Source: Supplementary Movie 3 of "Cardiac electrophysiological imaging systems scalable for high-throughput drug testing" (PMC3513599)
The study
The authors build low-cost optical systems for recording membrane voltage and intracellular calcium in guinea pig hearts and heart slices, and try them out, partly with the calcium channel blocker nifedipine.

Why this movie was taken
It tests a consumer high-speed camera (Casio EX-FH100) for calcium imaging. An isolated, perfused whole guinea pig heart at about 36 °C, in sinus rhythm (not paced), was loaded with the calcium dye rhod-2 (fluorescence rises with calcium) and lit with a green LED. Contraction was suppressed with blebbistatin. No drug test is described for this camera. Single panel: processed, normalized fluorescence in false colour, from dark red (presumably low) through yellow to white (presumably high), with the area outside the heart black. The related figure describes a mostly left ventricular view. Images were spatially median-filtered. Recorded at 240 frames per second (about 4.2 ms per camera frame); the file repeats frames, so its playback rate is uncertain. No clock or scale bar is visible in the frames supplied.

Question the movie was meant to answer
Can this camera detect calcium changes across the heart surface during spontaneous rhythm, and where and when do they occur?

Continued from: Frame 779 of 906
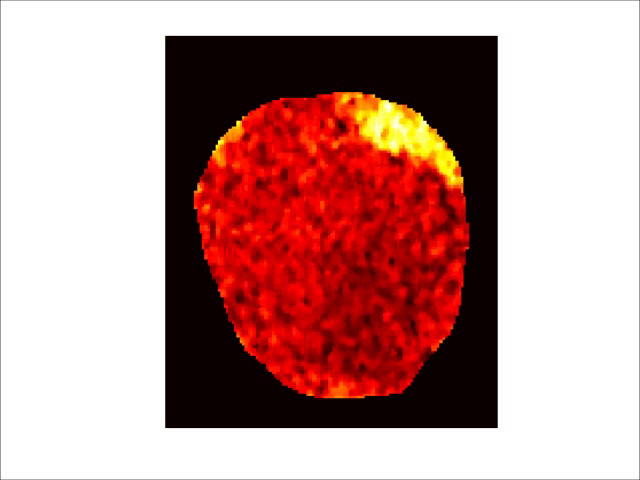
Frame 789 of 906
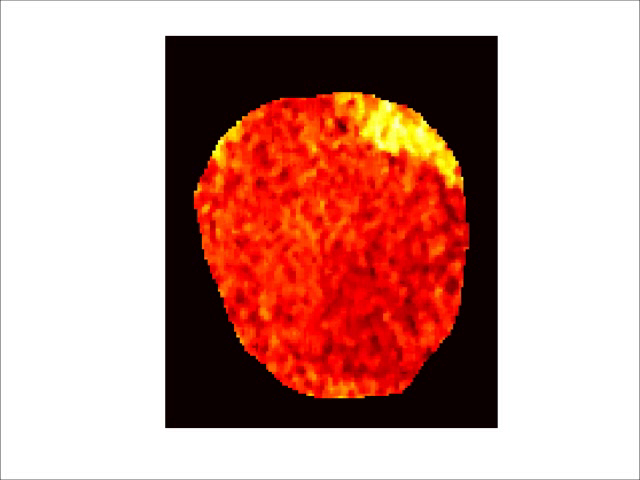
The ventricular myocytes are climbing further up their second calcium upstroke, with sarcoplasmic reticulum release still well ahead of removal. Rhod-2 fluorescence is almost flat at first, probably because of a repeated camera frame, then rises in two clear steps across nearly the whole wall with no levelling off.

The flank opposite the presumed left atrium and the adjoining central wall keep their lead. The lower central muscle toward the atrial side starts darkest and joins clearly only late, so the difference shifts in time without a sharp front. This repeats the first beat and fits later surface activation there, although slower local release could look the same.

The presumed left atrium stays high but keeps dimming, least at its outer end, so its myocytes are now clearing calcium while the ventricle loads. The flank just below it rises too, but less than more distant muscle, which again argues against direct spread from atrium to ventricle.

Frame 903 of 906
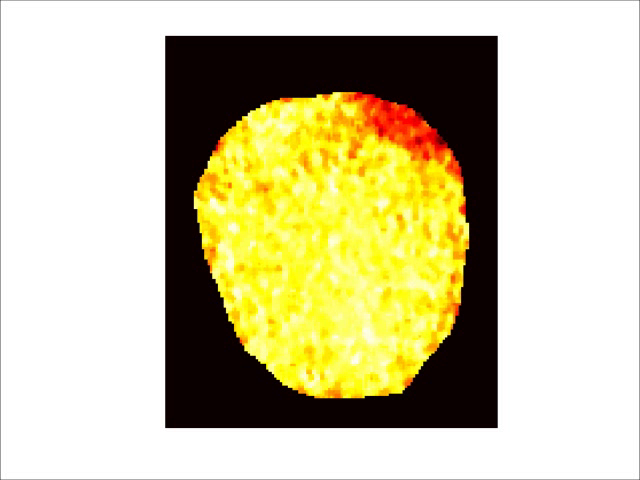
The ventricular myocytes finish their second calcium upstroke, hold a broad peak and begin to decline, while the presumed left atrium clears much of its calcium. Ventricular rhod-2 fluorescence climbs steeply early on, then flattens as sarcoplasmic reticulum release and continuing L-type entry come into rough balance with SERCA and sodium-calcium exchange. The lower central muscle lags on the way up, then overtakes the upper wall, as in the first beat, which favours a stable activation sequence. In the last images both dim by similar amounts, so this beat does not yet show whether the lower wall clears later.

The atrial patch passes through the same level as the rising ventricle, briefly losing its border, then reappears as a low area with about a third of its rise still left. It falls fast at first and then slowly, as clearance would. The opposite shoulder's margin rises with the ventricle before it dims, so its signal here is mostly ventricular or edge motion and gives little support to right atrium.

Two beats thus show the camera resolving separate atrial and ventricular transients in sinus rhythm. The movie ends as the second ventricular decline begins, so its recovery is not shown.

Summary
In a sinus-driven heart, each action potential opens L-type calcium channels, which trigger calcium release from the sarcoplasmic reticulum; SERCA and sodium-calcium exchange then remove it. The movie shows one complete ventricular calcium cycle and the start of a second.

The ventricle is in diastole at first. Muscle on one basal shoulder, probably left atrium, starts a rhod-2 rise near frame 165 and peaks near 223. The ventricle starts separately between about 225 and 237, peaks broadly near 320 while the atrial patch is clearing, falls mainly between 367 and 527, and approaches its floor by 557 to 703. The second atrial rise begins near 703 and is almost complete by 753. The ventricle follows by about 771, peaks near 860 and has just begun to decline when the movie ends.

A new camera image appears about every five file frames, about 4.2 ms, so the cycle of roughly 540 file frames lasts about 0.45 s, near 130 beats per minute. The companion movies support this scale: 5 Hz pacing takes the expected number of images, and the unprocessed recording of this heart gives a similar cycle. The ventricle trails the atrial patch by about 60 ms at half-rise in both beats. Conduction delay in the atrioventricular node probably explains most of this, but no voltage or ECG is shown.

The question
The movie clearly answers whether the camera detects calcium changes, and largely answers where and when. Transients rise well above noise without averaging visible beats together: frame 231 shows high calcium confined to the basal shoulder, and frames 367 and 903 show a high ventricle with a low atrial patch. Frames 481 to 703 show recovery, and frame 753 shows the atrial rise recurring. The order is atrial patch first, then broad ventricular activation, with the lower central wall lagging (237 to 253, repeated at 771 to 789). The unprocessed recording of the same heart shows the same order over five beats, and shows the early patch as a separate lobe set off by a cleft near the midline, as a left atrial appendage would be.

Chamber identity is still inferred and normalization hides true amplitudes. The frames are smoothed in time, so upstrokes look slower than in the unprocessed recording, exact onsets are blurred and no sharp wavefront is resolved. A right atrial signal on the opposite shoulder is not established, because that margin mostly follows the ventricle.

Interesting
The lower central ventricle rises about 8 ms after the upper wall at half-rise in both beats, and clears later by a similar amount in the one complete decline. Its upstroke is about as steep and its transient about as long as elsewhere, which favours later epicardial breakthrough from Purkinje-fed activation over slower local release. I am fairly confident of the lag, moderately so of its cause. Simultaneous voltage and calcium mapping, with pacing from different sites, would test it: an activation lag should move with the pacing site.

The presumed atrium has lost more than half of its rise when the ventricle peaks. Its earlier start explains part of this, but measured from its own upstroke its first transient is also briefer, about 90 ms at half height against about 170 ms in the ventricle. Guinea pig atrial strips likewise have shorter action potentials and calcium transients than ventricular ones (PMC10650485). A briefer action potential or faster SERCA uptake could cause this; I am fairly sure of the timing, not the mechanism. Slowing SERCA with a low dose of thapsigargin would help separate them.

The atrial lead over the ventricle is similar in both beats, about 13% of the cycle. This fits one-to-one nodal conduction, and the unprocessed recording shows a comparable lead, about 54 ms, in each of five beats. A simultaneous ECG over many beats, with adenosine to slow nodal conduction, should lengthen the interval if the reading is right.

